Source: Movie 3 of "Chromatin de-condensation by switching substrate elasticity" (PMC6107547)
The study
The authors move human SW480 colon cancer cells back and forth between a soft polymer film (polyelectrolyte multilayer, about 20 kPa, called E20) and hard glass, and ask how this affects the cells' survival, motility and chromatin compaction.

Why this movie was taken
It is part of the motility comparison between substrates. From the text and file order it most likely shows untreated cells on their second E20 exposure: cells recovered from a first 24 h on E20 were grown on glass for about two weeks, then replated on E20. The text once also cites Movie 3 for the third exposure, so the round is not fully certain. Left panel: phase contrast with nuclei in blue (Hoechst 33342, labelled H42). Right panel: the nuclear stain in grey, with software-tracked nuclei and their trajectories in arbitrary colours; not all nuclei are tracked. One image every 15 min for 20 h, starting after 24 h of culture. Clock in hours; scale bar 100 µm.

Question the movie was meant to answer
How do the cells behave on this soft substrate over 20 h, in shape and in movement, and how far do individual nuclei travel?

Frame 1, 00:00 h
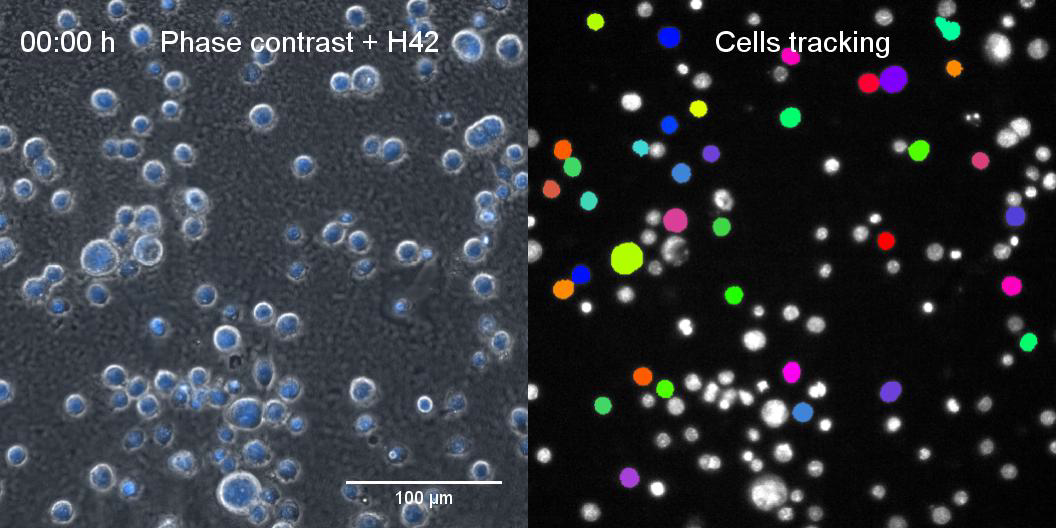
SW480 colon cancer cells normally grip a stiff surface through integrin adhesions, pull on it with actomyosin, and use that traction to spread, flatten their nuclei and crawl. A film of about 20 kPa may give those adhesions too little resistance to mature. Missing binding sites are the weaker explanation: in freshly plated mitotic SW480 cells, active β1-integrin was unchanged on this kind of film, and the authors argued that rigidity rather than surface chemistry drives the difference from glass (PMC3805547). The experiment asks whether cells that survived an earlier exposure, probably making this their second, can spread and migrate on it; Hoechst-stained DNA lets nuclear displacement stand in for cell movement.

After 24 h on the film, the cells have barely spread. Nearly all are rounded, with bright phase rims and no obvious lamellipodia; they sit singly or in loose clusters, and only an occasional cell looks slightly elongated. Their nuclei are mostly round, about 10–13 µm across, as expected when little tension flattens them. A few cells are giant, with nuclei near 20 µm, probably polyploid. Other nuclei are small and intensely stained, or lobed and uneven, suggesting compacted chromatin, mitosis or dying cells; Hoechst enters living and dead cells alike, so it cannot decide. Rounding alone does not mean death either. No tracks have accumulated yet, so motility remains unknown.

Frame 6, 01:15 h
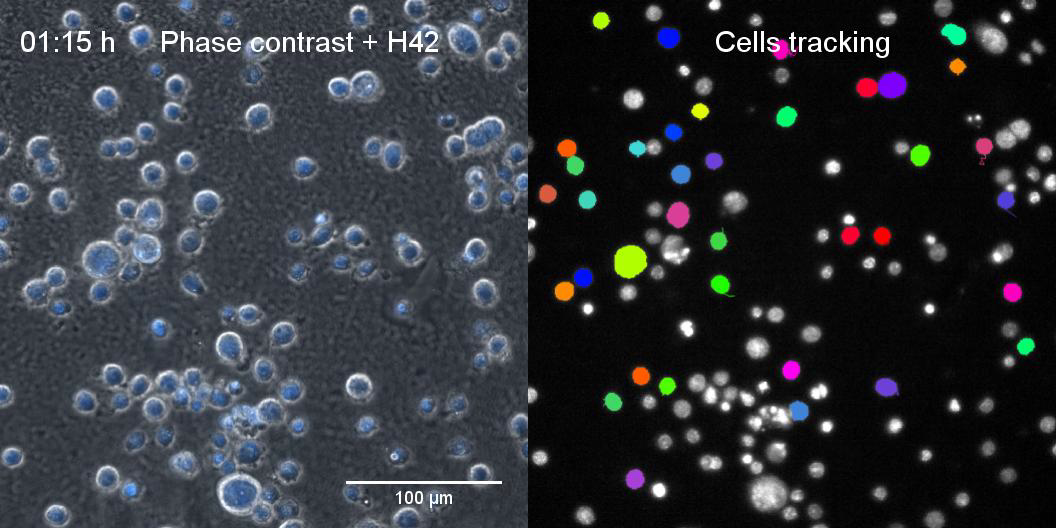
Over these 75 minutes most cells stay rounded and nearly in place, as expected if weak adhesion to the film limits traction. Most tracked nuclei shift by only a few micrometres. The exceptions, such as one cell that narrows to a teardrop as its nucleus travels about 12 µm, show that some can still change shape and reposition. A second tracked nucleus beside a marked one is newly labelled, not a daughter.

One giant cell in the dense lower cluster dies. Its large nucleus shrinks by 00:30, then breaks into several bright pieces while the cell body turns granular and blebbed. This sequence fits apoptosis, in which caspases drive chromatin condensation and nuclear breakup; a failed division of a polyploid cell could have triggered it.

Another round cell, to the right of the large-nucleus group at left, seems to leave mitosis without dividing. Its chromatin starts as a compact ring with a dark centre, becomes kidney-shaped by 00:30, and by 01:15 is one larger, paler, round nucleus; no second cell appears. Mitotic exit without segregation would leave a polyploid nucleus, though a condensed interphase nucleus relaxing is possible.

Elsewhere a small, bright nucleus swings part-way around a larger neighbour, roughly 20 µm along its rim in 45 minutes. It is probably a loosely attached or dying cell being carried passively, so nuclear displacement need not mean crawling.

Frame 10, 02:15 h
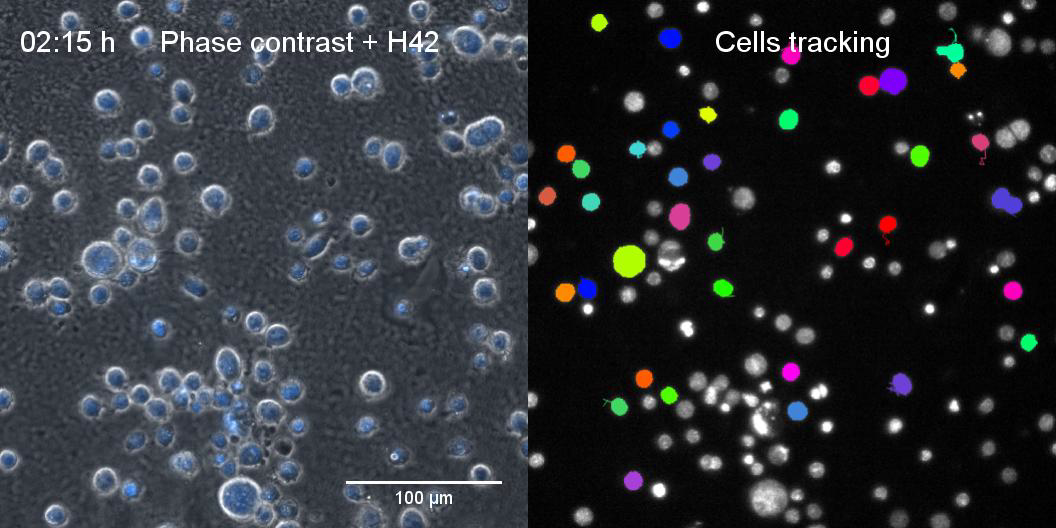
Most living cells still grip the film too weakly to spread. They remain round, and most tracked nuclei shift by only a few micrometres. Some of the movement looks like rocking: one isolated round cell moves about 8 µm, back, then out again, ending only about 9 µm away. A small, bright nucleus also circles from one side of its larger neighbour to the other, more like passive carriage than crawling. A few cells may generate directed traction. One cell in the sparse central group stays spindle-shaped as its nucleus lengthens and travels about 8 µm; its rounded neighbour moves a similar distance the other way.

The dying giant cell continues to come apart. Its DNA fragments rearrange and partly gather into a larger bright mass, while dark blebs appear beside its body, fitting late apoptosis. A second giant nucleus holds a bright chromatin band, either mitotic or dying.

The newly doubled tracked nucleus is probably a neighbour that moved alongside, not a division.

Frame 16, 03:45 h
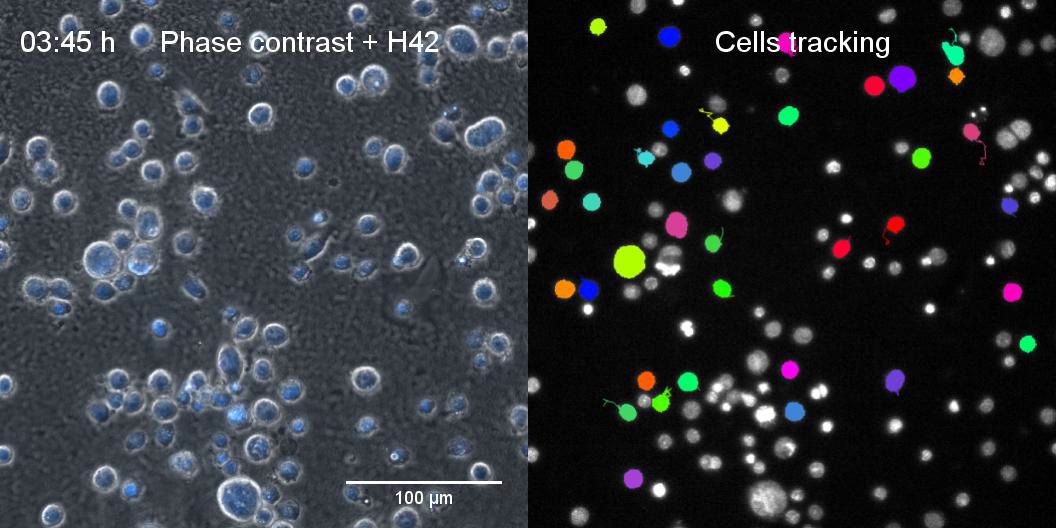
Adhesion to the film still seems too weak for most cells to flatten or travel: they remain rounded, and most tracked nuclei shift by only a few micrometres. A minority probably engage their adhesions. Beside the small DNA fragments in the upper right, a tapered cell carries its nucleus another 9 µm or so in its earlier direction, which looks more like crawling than rocking. In the upper left, two adjoining cells shift together by roughly 10 µm, and one extends a pointed process by 03:45. Polarised shape is not enough, however: the central spindle-shaped cell stays elongated, yet its nucleus makes almost no net progress.

The dead giant cell's scattered DNA fragments draw together into one compact, bright mass by about 03:30, probably as the remnant collapses. The other giant's chromatin band persists for these 90 minutes without anaphase, favouring mitotic arrest or death over normal division.

The doubled tracked nucleus is single again, supporting the view that neighbours were briefly merged by the software.

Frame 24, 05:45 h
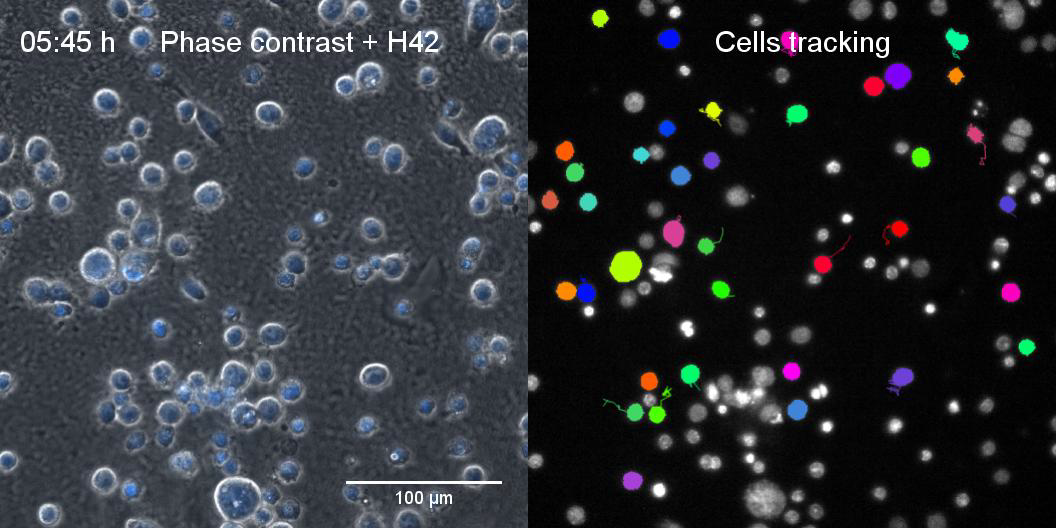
Cell-film adhesion supports spreading in only a few cells, while most remain rounded and nearly stationary. In the upper left, the cell that had extended a process flattens into a spindle, losing its bright phase rim as its fainter nucleus travels roughly 18 µm, while its round neighbour swings back by about 11 µm. Integrin adhesions in the spindle are probably bearing actomyosin force. The central spindle does now crawl: its nucleus moves about 15 µm, mostly before 05:00–05:15, then the cell rounds up beside a neighbour, as if its trailing adhesions had let go. The tapered cell at upper right stretches forward until 04:45 and recoils by 05:15, so it gains only about 3 µm: its front grips, but not firmly enough to hold.

In the lower cluster, the dead giant's compact DNA mass fades from about 04:45 and is only a diffuse haze by 05:15–05:30. The bright nuclei just beside it were there before and are not its pieces. Lysis with DNA dispersal or degradation would explain such a quick loss. The living-looking cells also draw together; one with a bright chromatin crescent moves about 27 µm into the clump, probably pulled by cell-cell contacts or shifted by the collapse.

The other giant's chromatin band still persists without anaphase.

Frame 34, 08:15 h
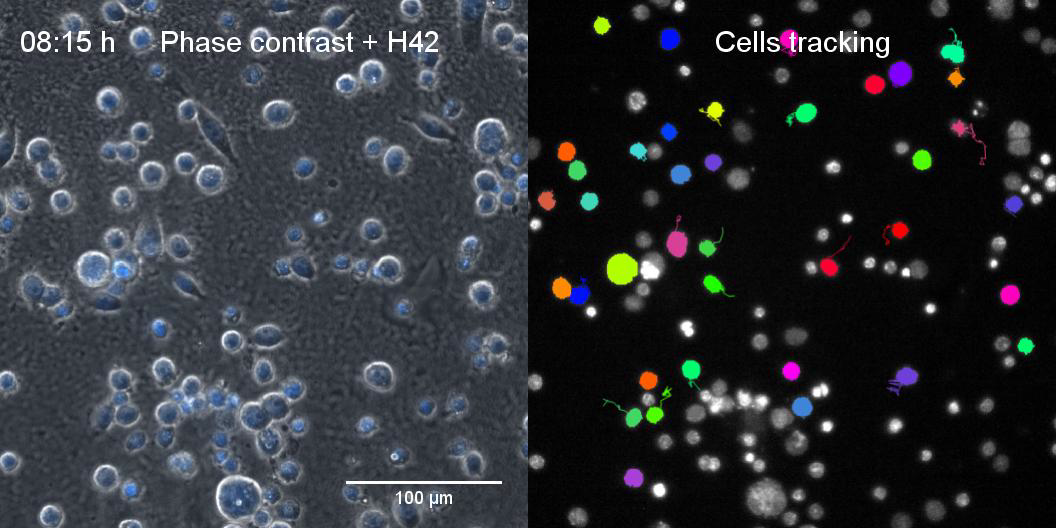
More cells are now gaining a foothold on the film, but spreading still yields little migration. The central cell that had rounded up beside its neighbour flattens and tapers, and another above the lower cluster becomes lens-shaped with a fainter nucleus. Their adhesions probably bear enough actomyosin tension to flatten them. Travel stays short: the upper-left spindle's nucleus shifts only about 6 µm, while the upper-right tapered cell resumes its earlier course for about 11 µm. Most cells remain round and nearly stationary.

The second giant's chromatin band gathers into a compact, lobed mass by about 07:00 and stays that way, which now favours death over continued mitotic arrest.

In the lower cluster, a large-nucleus cell moves nearly 30 µm along the clump to press against another large cell, while the cell with the bright chromatin crescent shifts outward by roughly 20–25 µm, mainly around 06:30–07:00. Such exchange suggests pushing or sliding within a loose aggregate. Where the giant's DNA mass had been, a faint haze and a granular ghost remain, consistent with a lysed cell.

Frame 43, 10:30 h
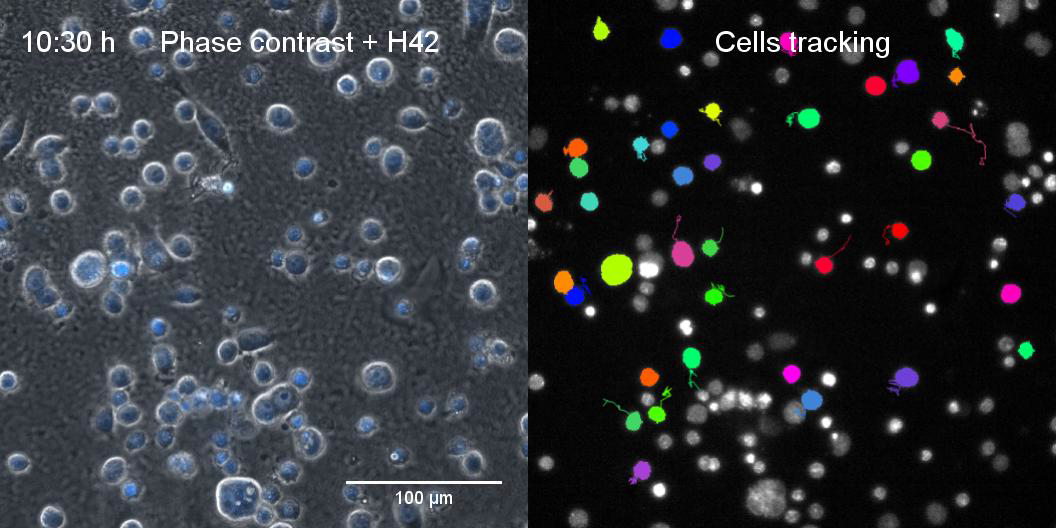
The population is still cycling as well as dying: weak spreading does not stop an untracked round cell in the upper left from dividing. Its chromatin is grainy at 08:15, compact at 09:00 and already two masses at 09:15. The split is uneven: once the daughters sit clearly apart, around 10:00, one nucleus carries about twice the Hoechst signal of the other. That points to faulty segregation, which earlier work found more often in SW480 cells on these soft films than on glass (PMC3805547). The daughters sit side by side and still have not spread at 10:30.

Just below the upper-left spindle, the round cell whose compact chromatin relaxed into one large, pale nucleus during the first hour probably undergoes apoptosis. Large blebs erupt by 08:45, its chromatin condenses unevenly by 09:00, and from 09:15 one compact DNA mass lies beside faint debris. Its earlier undivided exit from condensation could have marked it for death, but the trigger is unseen.

Foothold is reversible. The upper-right tapered cell moves about 13 µm farther, then rounds up with a thin tail, as if it contracted toward its front. The upper-left spindle stays flat and nearly still. In the lower cluster, two large cells press into one oval outline, probably through tight cell-cell adhesion; fusion or engulfment cannot be excluded.

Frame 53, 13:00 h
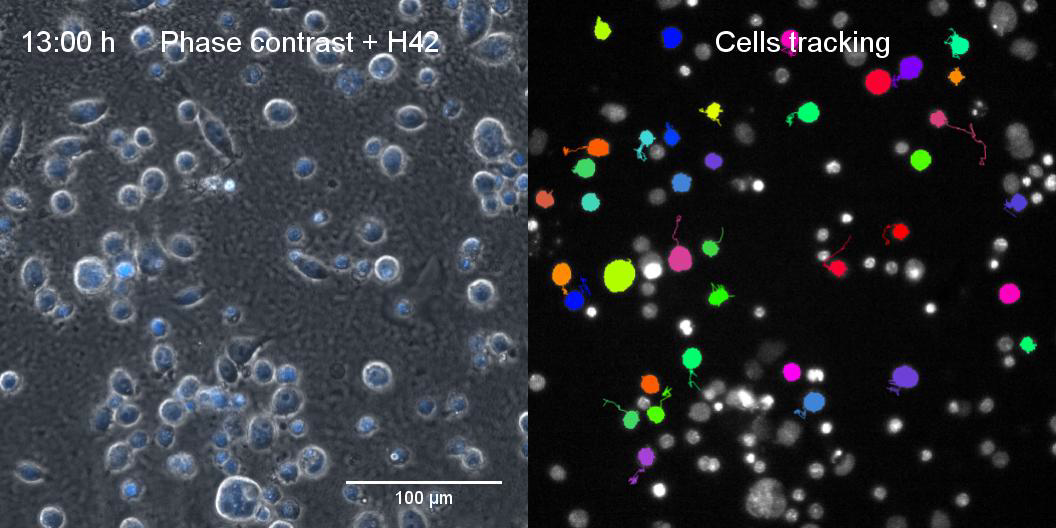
More cells are now anchoring well enough to spread. The upper-left cell beside its stationary neighbour flattens into a lens as its nucleus travels about 14 µm, and the central cell stretches back into a spindle, its nucleus backtracking roughly 9 µm. The upper-right tapered cell holds a lens shape without travelling, so adhesion and sustained crawling remain separate. Most nuclei still move only a few micrometres.

The unequal pair from the earlier division rejoins. One lens-shaped outline encloses both by 11:00, and the nuclei overlap by 11:30. Cytokinesis may have regressed, leaving a binucleate cell, one possible route to the giant polyploid cells; in dermal fibroblasts on soft gels, division fails at just this stage, after the intercellular bridge has formed (PMC4571092). Closely apposed sisters would look similar.

A different kind of death appears in the tracked round cell beside a larger round neighbour near the top. Between 11:15 and 12:00 its bright rim vanishes, its body turns granular, and its nucleus broadens by about 60% in area. No edge advances, so swelling and lysis fit better than spreading; the stain does not report membrane rupture.

In the lower cluster, the two large cells sharing an oval outline separate, so reversible adhesion fits better than fusion or engulfment. The second giant's lobed DNA draws into one rounded mass, further supporting death.

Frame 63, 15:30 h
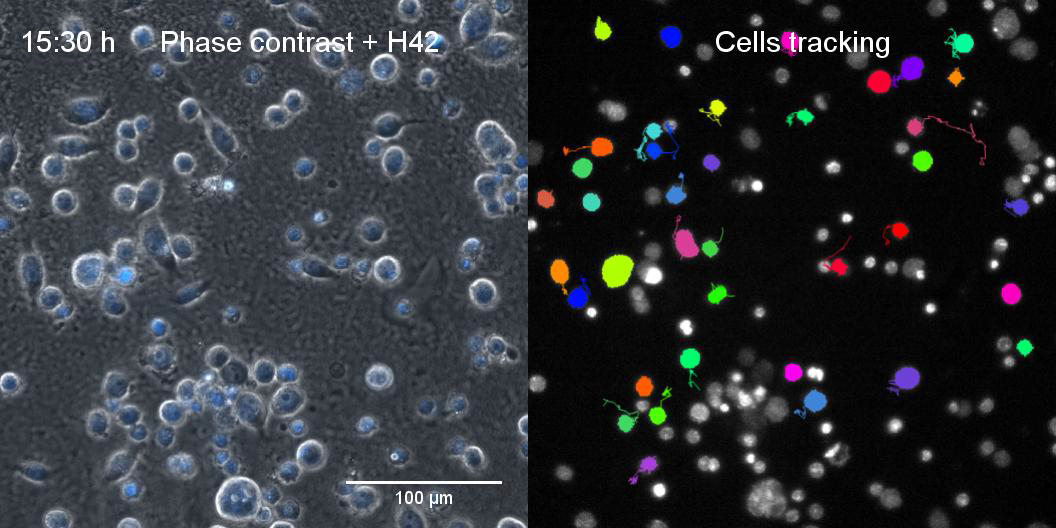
A clean division shows that cells can proliferate here without spreading. A tracked round cell in the upper centre keeps its bright rim while its chromatin compacts by 15:00; at 15:15 it is two round daughters, with about equal Hoechst signal by 15:30. The smaller tracked nucleus is therefore one daughter, and its last displacement is partly chromosome segregation, not crawling.

Traction is improving locally. The upper-right tapered cell resumes its earlier course for roughly 16 µm and rounds toward its front with a thin tail, again fitting stepwise extension and contraction. Beside the large pale-nucleus cell at left, a big cell elongates with its nucleus, which moves about 11 µm, and extends a process toward a neighbour that becomes teardrop-shaped. Cell contact may add to grip on the film.

In the lower cluster, one cell becomes a spindle by 14:45, then rounds up again, while flat cells at the cluster's upper edge also contract. Spreading remains reversible, and most nuclei barely travel. Below the cluster, the cell that has carried a bright chromatin crescent for hours changes: the chromatin spreads into a ring by 15:15 and thickens into a band on one side by 15:30, either a late attempt at mitosis or condensation before death.

In the upper-left trio the cells turn around one another near 15:15–15:30, and the tracker probably swapped one tracked cell with its untracked neighbour; the other tracked cell, displaced about 14 µm, is followed without a jump.

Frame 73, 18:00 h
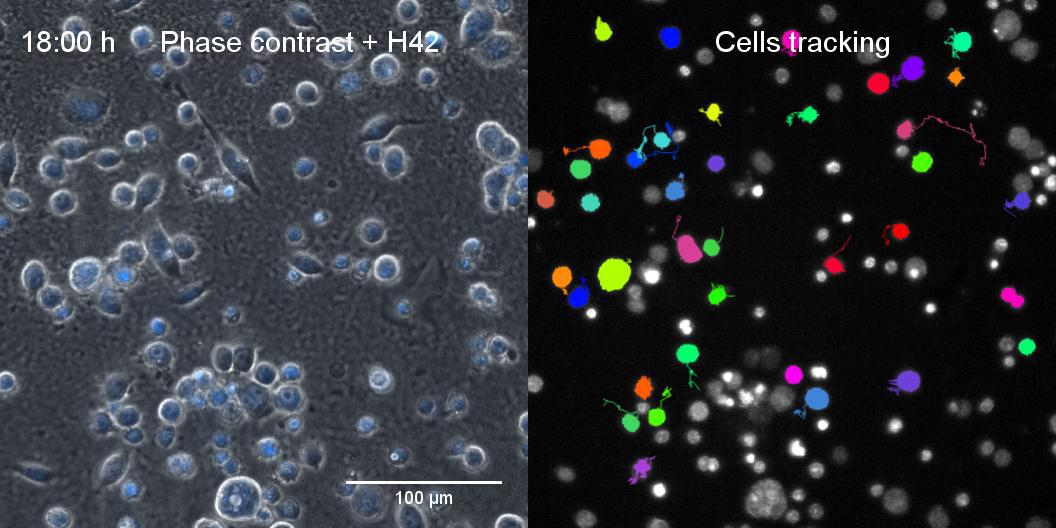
A few cells now build enough traction to stretch strongly, although most remain round and nearly still. The untracked spindle near the bright debris in the upper left elongates to roughly 75 µm, with a thin tail behind it, as its nucleus advances about 21 µm by 17:30 and then slips back slightly. Its front probably pulls while rear adhesions hold. One of the neighbouring trio leaves as a lens-shaped cell, travelling about 14 µm, and the possibly binucleate cell flattens further, its two nuclei broadening within one outline. The upper-right tapered cell re-extends, but the elongated cell at the far left rounds up, so grip remains reversible.

Another cell divides without spreading. At right, the chromatin of a tracked round cell is two-lobed at 16:45, and two round daughters sit apart at 17:00. By 17:15 they press together again with blebbed outlines, both still with round nuclei. The sisters in the upper centre drift from about 13 to 20 µm apart while staying round, but a faint thread still spans the gap, so abscission may be unfinished.

Below the lower cluster, the crescent cell comes apart. Its bright chromatin gathers on one side by 16:00, and between 16:15 and 17:00 the body parts into two: one half takes nearly all the stain as compact lobes, the other keeps only a faint round signal. A grossly unequal, abortive division or a dying cell sliding off a partner would both fit; it is not a normal mitosis.

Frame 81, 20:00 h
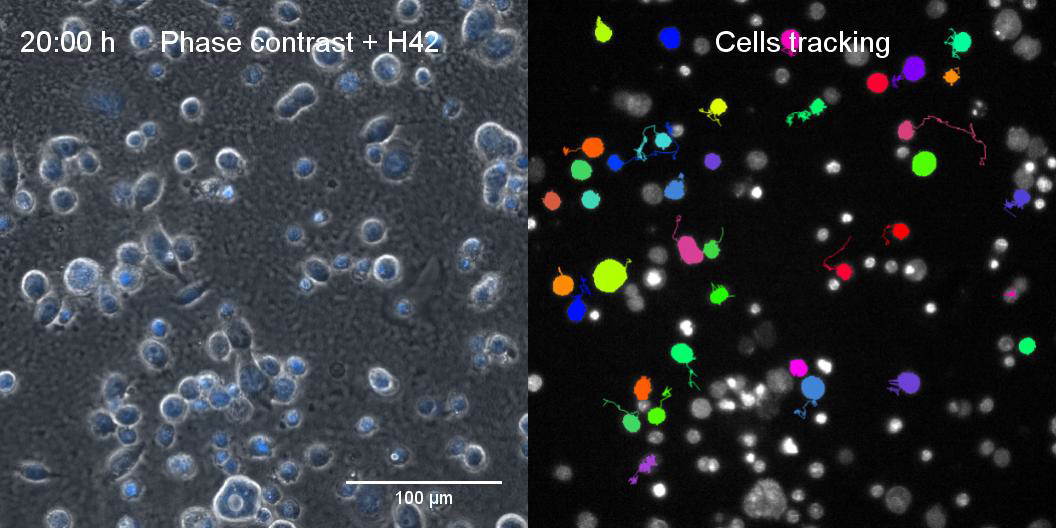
Footholds on the film keep failing, and stored tension turns release into movement. The strongly stretched upper-left spindle reverses: its nucleus moves roughly 20 µm back along the tail by 19:45, then springs forward about 17 µm by 20:00 as the cell rounds up and the tail disappears, probably because the tail's adhesions let go. The central spindle also shortens, and the upper-right tapered cell makes no further progress. The cell that left the upper-left trio rounds up against a neighbour.

Not every lost rim is spreading. Below the tapered cell, a tracked round cell loses its rim from 19:15 as its nucleus broadens by about 60% in area by 20:00; a second, touching a round cell at upper left, loses its rim within 15 minutes at 19:00. Neither extends an edge, so swelling before lytic death is likelier than flattening. In the bottom giant a clear vacuole grows from about 7 to 10 µm, perhaps stress or failed recycling of engulfed material. A large cell in the lower cluster does stretch.

The two nuclei of the possibly binucleate cell shift together within one flat outline, favouring failed cytokinesis. The separated sisters are drawn back together from 19:45 and share one peanut-shaped outline by 20:00.

Over 20 hours, 30 of 38 tracked nuclei end within 20 µm of their starting points, with a median of about 13 µm; the tapered cell, the clearest crawler, ends about 52 µm away. The film permits survival and some division, but rarely sustained migration.

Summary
SW480 cells crawl when integrin adhesions carry actomyosin force to the substrate and the rear lets go in turn. On this film that link probably bears force poorly and fails easily. At 00:00 nearly all cells are round, and most remain so. From about 04:00 to 08:15 a minority flatten into lenses or spindles with fainter, broader nuclei, and more do so by 13:00–18:00. Spreading is reversible: the upper-left spindle stretches to about 75 µm by 18:00, then recoils and rounds up by 20:00. The upper-right tapered cell advances by extending and contracting. Loose clusters exchange members, so contact or passive carriage also moves nuclei.

Cells still cycle: round cells divide at 09:15, 15:15 and 17:00, yet every pair of daughters comes back together, and the first pair is unequal and ends in one outline. Others die, by fragmentation (a giant after 00:30, a round cell at 08:45–09:15) or by apparent swelling (one cell at 11:15–12:00, two more by 20:00). A second giant's unresolved chromatin band also points to death, and a cell carrying a chromatin crescent for over 13 hours finally parts into a bright and a nearly unstained body.

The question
Partly answered. Comparing 00:00, 08:15 and 20:00 shows a mostly round, weakly spread population with a modest, unstable gain in elongated cells. At 20:00, 30 of 38 tracked nuclei lie within 20 µm of their starts (median about 13 µm). The tapered cell is the clear exception, ending about 52 µm away; one cell of the upper-left trio ends about 43 µm away, part of it by rolling around its neighbours. Untracked cells, dead nuclei, passive shifts and neighbour merging limit any population average. Untracked nuclei also dim by about 30% over the first 10 hours, so only sudden, local fading indicates flattening. In the study's first-exposure E20 movie almost every cell keeps its place and shape for 20 hours, so even this limited activity is not typical of all exposures. This movie itself contains no glass control, so it cannot show whether stiffness or earlier exposure sets the motility.

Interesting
1. Failed division may generate polyploid cells. The upper-left daughters, with roughly 2:1 DNA signal, share one outline by 11:00 and still do at 20:00; the upper-centre sisters stay linked by a faint thread and rejoin at 19:45–20:00; the right-hand pair rejoins by 17:15. Without traction, sisters may be unable to pull apart and finish abscission, as in fibroblasts on soft gels (PMC4571092). Rejoining is clear; failed cytokinesis is moderately likely for the first pair only. Membrane and midbody labels would decide, and DNA content would test whether the giants are polyploid.

2. Cells divide without spreading, notably at 15:00–15:15 and 16:45–17:00. Anchorage usually promotes S-phase entry, so these cells may have weakened that control or committed before filming. After mitotic SW480 cells were replated on similar films, about a quarter still incorporated BrdU (PMC3805547), which favours the first. A FUCCI cell-cycle reporter with EdU, starting at plating, would show whether cells enter S phase while round.

3. Many small, bright nuclei stay compact and almost motionless throughout. They could be dead cells that remain attached or living cells with condensed chromatin, and counting them would distort both motility and compaction measurements. Persistence is clear; viability is unknown. Propidium iodide, a caspase-3/7 reporter and replating onto glass would separate these possibilities.

